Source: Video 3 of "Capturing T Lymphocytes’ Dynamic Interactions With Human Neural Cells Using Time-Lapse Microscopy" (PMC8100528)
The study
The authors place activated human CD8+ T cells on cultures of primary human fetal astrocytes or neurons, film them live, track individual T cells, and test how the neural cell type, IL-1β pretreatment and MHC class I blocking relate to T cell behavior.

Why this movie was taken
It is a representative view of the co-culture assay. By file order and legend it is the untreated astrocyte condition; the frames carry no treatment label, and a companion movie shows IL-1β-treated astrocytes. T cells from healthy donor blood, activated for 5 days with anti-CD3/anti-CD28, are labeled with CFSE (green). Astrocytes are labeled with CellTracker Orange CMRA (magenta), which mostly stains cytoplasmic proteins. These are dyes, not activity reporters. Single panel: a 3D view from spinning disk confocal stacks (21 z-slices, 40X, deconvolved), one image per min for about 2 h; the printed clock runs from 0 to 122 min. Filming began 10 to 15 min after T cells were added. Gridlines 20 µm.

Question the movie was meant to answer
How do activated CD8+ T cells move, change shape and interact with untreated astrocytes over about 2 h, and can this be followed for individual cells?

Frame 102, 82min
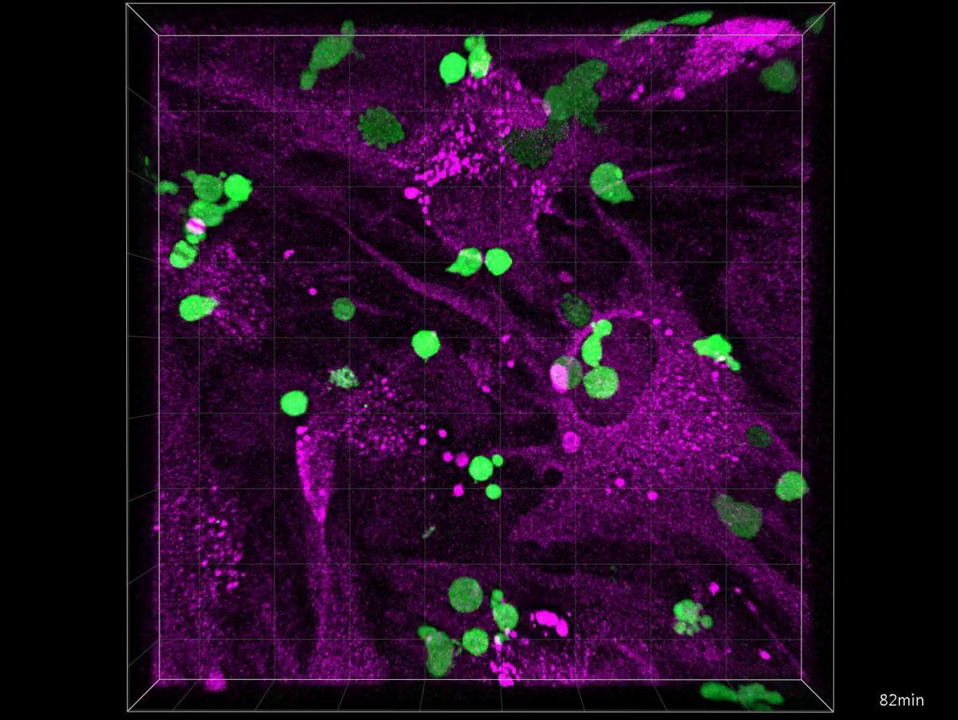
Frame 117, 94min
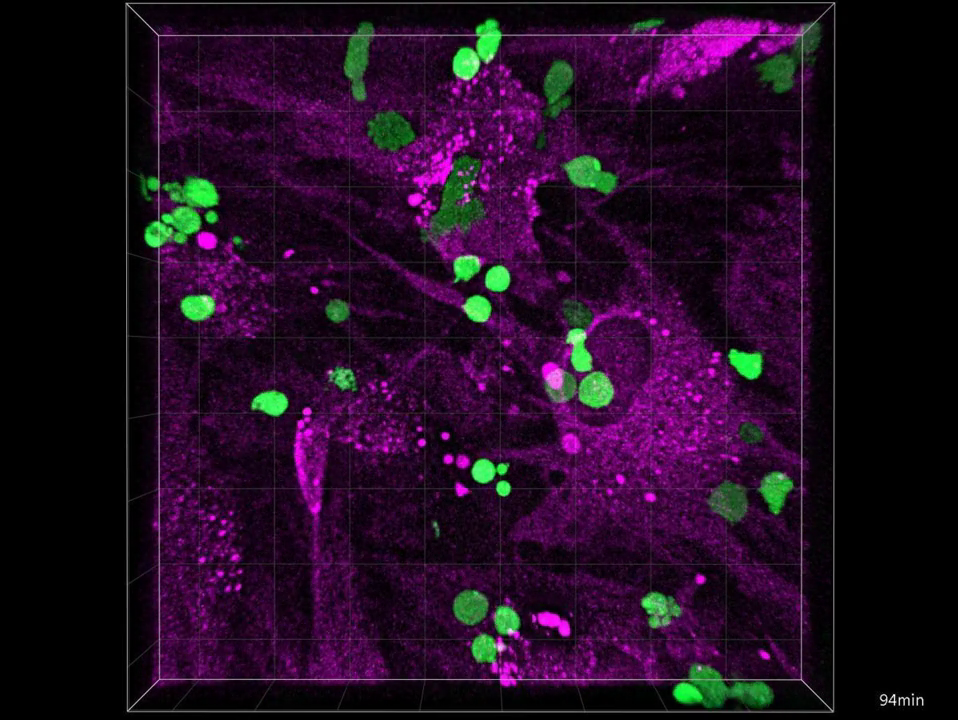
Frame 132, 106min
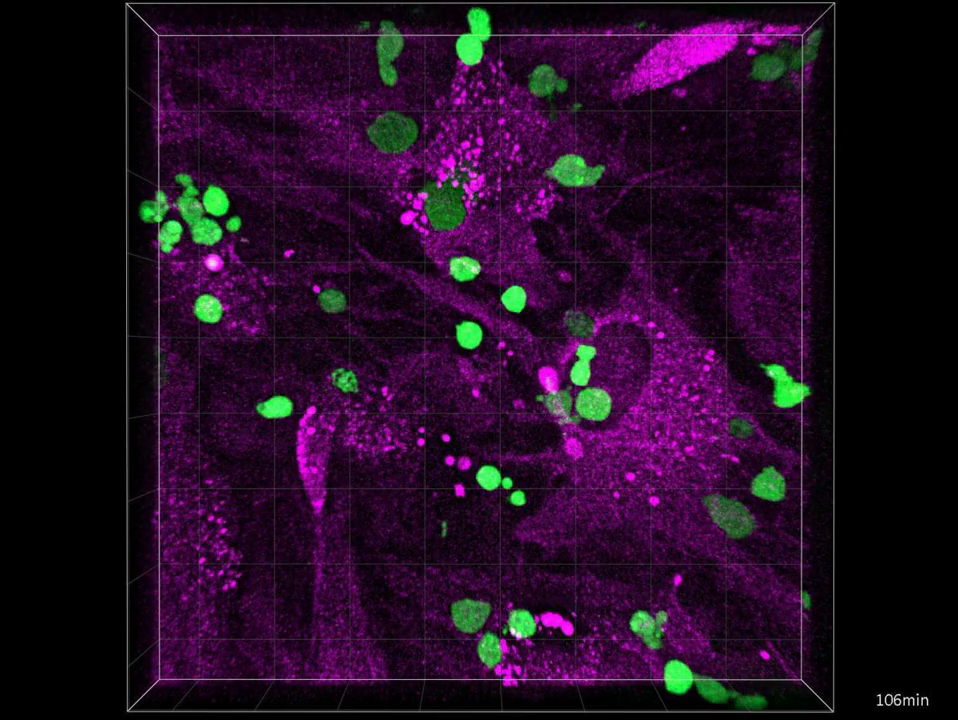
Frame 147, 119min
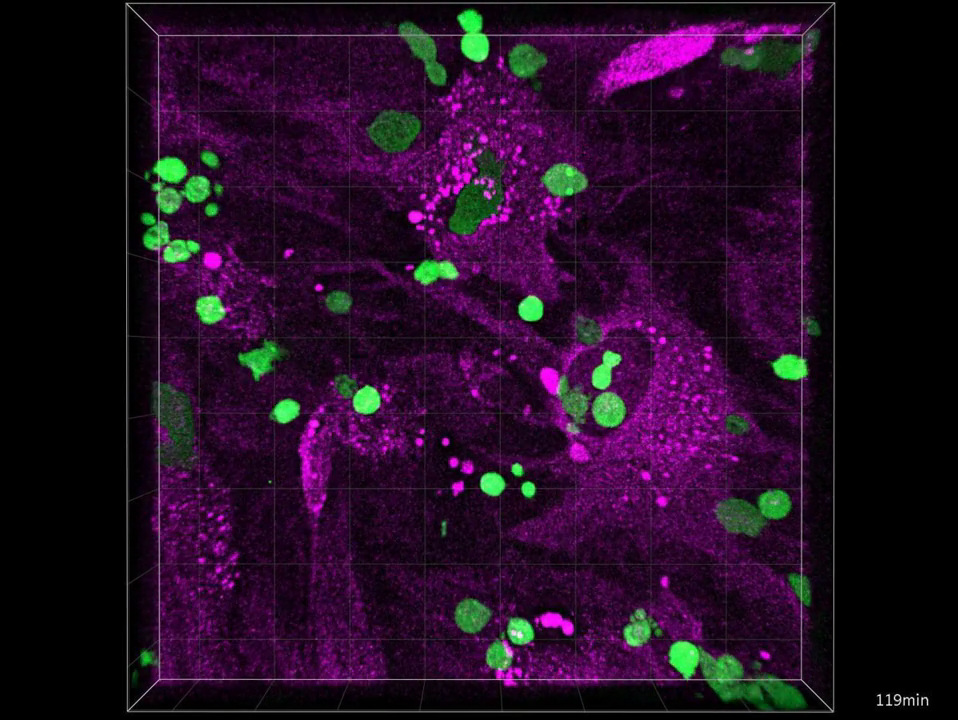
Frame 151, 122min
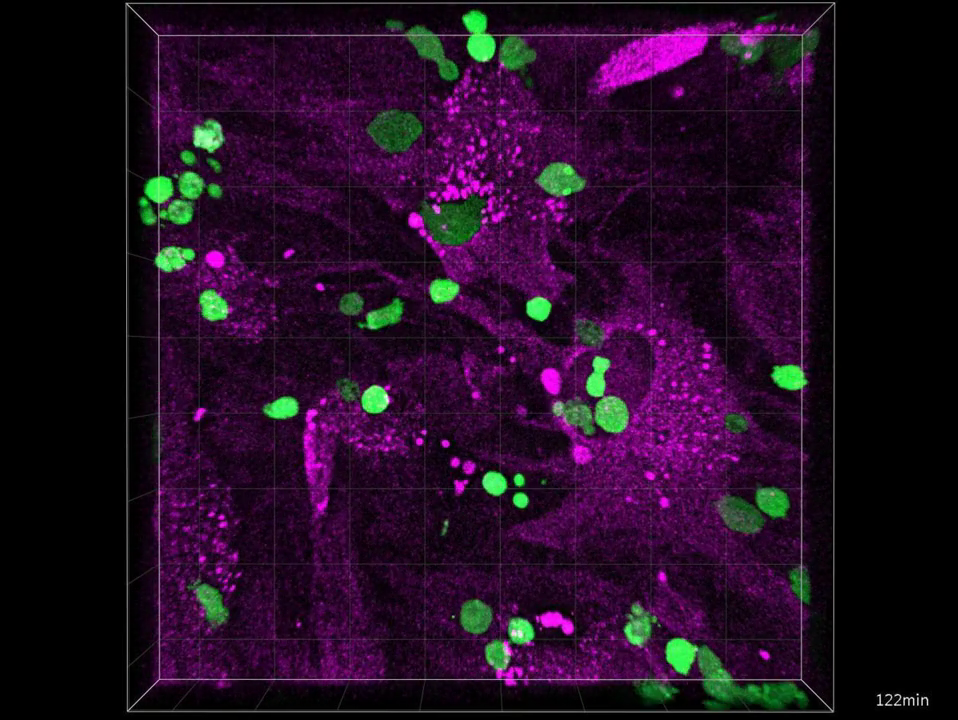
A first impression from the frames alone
A T cell that enters the upper astrocyte's territory becomes enclosed by granules and occupies the nuclear region: beneath it, or possibly inside it (emperipolesis-like). Seen: after 82 min a dim T cell reaches the perinuclear zone, covers the former nuclear oval (94-97 min), then stays there changing shape. From 106 min CMRA granules crowd around much of its outline, and the astrocyte's nuclear oval is no longer clearly recognisable beside it. The notes assume a position below the astrocyte. Inference: a granule-lined border around a motile body also fits a deep membrane pocket or true cell-in-cell entry, with nucleus and organelles displaced. Its failure to leave for roughly 35 min despite constant probing fits enclosure. Known: live lymphocytes can enter other cells by emperipolesis, and T cells are reported to indent neural cell membranes in such co-cultures. A projection cannot separate under, within and above.

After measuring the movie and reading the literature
T cell probably slides under an astrocyte
One T cell flattens and probes for about 35 minutes near the middle of an astrocyte and pushes its contents aside; it is most likely squeezing beneath the cell, as the paper describes, but the view from above cannot rule out that it is inside.

The test that would settle this, a side view of the stack, cannot be run on the published movies. What follows concerns one T cell in one astrocyte.

The T cell enters from the right margin at about 82-87 min, lies across the upper nuclear oval at frame 108, and is still moving beside it at 122 min. The first reader asked whether it had been enclosed, with granules and nucleus displaced around it. The cell is real; the signs offered for enclosure do not hold up.

The pixels do limit its position. In this movie bright T cells leave the astrocyte dye seen with them unchanged (0 of 10 cell-views with a hole), whereas dim, flat cells lower it (4 of 5 views, from three cells including the target). The target's core signal falls to about 30 where 60-70 stood before, and refills at 4 of 4 checked positions when it moves off. It thus seems to thin or push aside astrocyte material, from beneath or from inside, rather than lie on top. The rule is not general: in the IL-1β movie, 2 of 6 dim and 2 of 3 bright views show a low ratio, so a rendering contribution remains possible.

One comparison cell in the same astrocyte separates the clues from the conclusion. As it crossed the granule field at frames 8-23, granules on its rim rose to 0.36, against 0.10 in those pixels at frame 1, then fell to 0.01 by frame 30. It then sat in the left part of the astrocyte to the end without a rim. The target's rim reached at most 0.29. A granule border therefore forms and vanishes with passage through a granule-rich place, and long stay occurs without it. But this cell also never left the astrocyte outline, so it does not show that either cell is beneath.

The nucleus is not replaced. Its oval is intact at frames 111-114, and a smooth granule-free zone stays beside the T cell, about 8 µm lower while the astrocyte retracts. Whether the T cell pushed it is inference.

The authors, who had the stacks, say poking cells 'slowly glided under the astrocyte monolayer while still actively moving their protrusion'. Under endothelium, T cells flatten and slow in the same way. In liver endothelium, however, a similar dye hole accompanied true intracellular crawling, proven by EM and side views.

Verdict: most likely the under-gliding already reported, about 78%; inside the astrocyte about 15%. New in print would be only the local displacement of granules around one cell.

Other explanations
1. Inside an astrocyte pocket, vacuole or channel (~15%). For: the same CellTracker displacement marked lymphocytes inside liver endothelium, where EM and xz views proved location; some lobes overlap granules; long stay. Against: no closing step or round vacuole seen; it stays flat and keeps extending lobes; granule rim is neither full nor lasting in the comparison cell.
2. On top (~3%). For: depth unmeasured. Against: bright cells give 0 of 10 holes in this movie, the target does.
3. Renderer effect such as depth shading as the main cause of the hole (~4%). For: 2 of 3 bright cell-views in Movie 4 also show a low ratio. Against: additive behavior of bright cells here; it would not make the moving flat cell.
4. Inside the nucleus: no support; smooth zone remains beside it.

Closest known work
Nearest: PMC8100528 (source, opened): under-gliding with active protrusions in this same assay. Left as new: only the one-cell detail of granules and perhaps nucleus being moved.
PMC5810271 (opened, passages): T cells under endothelium are flattened, larger in area and slower, and deform cytoplasm around stiff nuclei; differs in host cell and in proving the position by interference reflection.
PMC5321563 (opened, passages): lymphocytes crawling inside liver endothelium, CellTracker cytoplasm displaced, with EM and xz proof; similar top view, proof absent here.
PMC10513376 (opened, keyword passages): same group, machine classification; no hit for underneath, beneath or engulf.
PMC6991671 (search summary only): CD8 emperipolesis in bile-duct cells. PMC7057271 (search summary only): hepatocytes engulf CD4+ but not CD8+ T cells.

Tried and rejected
Granule rim as a mark of enclosure: rejected, it rose and fell around a comparison cell (0.10 to 0.36 to 0.01). Long stay as a mark: weak, another cell stayed to the end without a rim, though its own depth is unknown. Nuclear loss: rejected. Two independent comparison cells: withdrawn, tracking shows they are one. My first size comparison of bright cells used a stricter threshold; at equal threshold the bright objects, some of them merged clusters, have medians of 61-78 µm² and 90th percentiles of 169-181 µm², so size alone does not separate them. Dim-hole link as a general rule: withdrawn, fails the count in Movie 4. Intensity trends: not used, time points normalized. Nuclear tracking usable only coarsely: mask leaked at e.g. frames 107, 121-125, 141, 148.

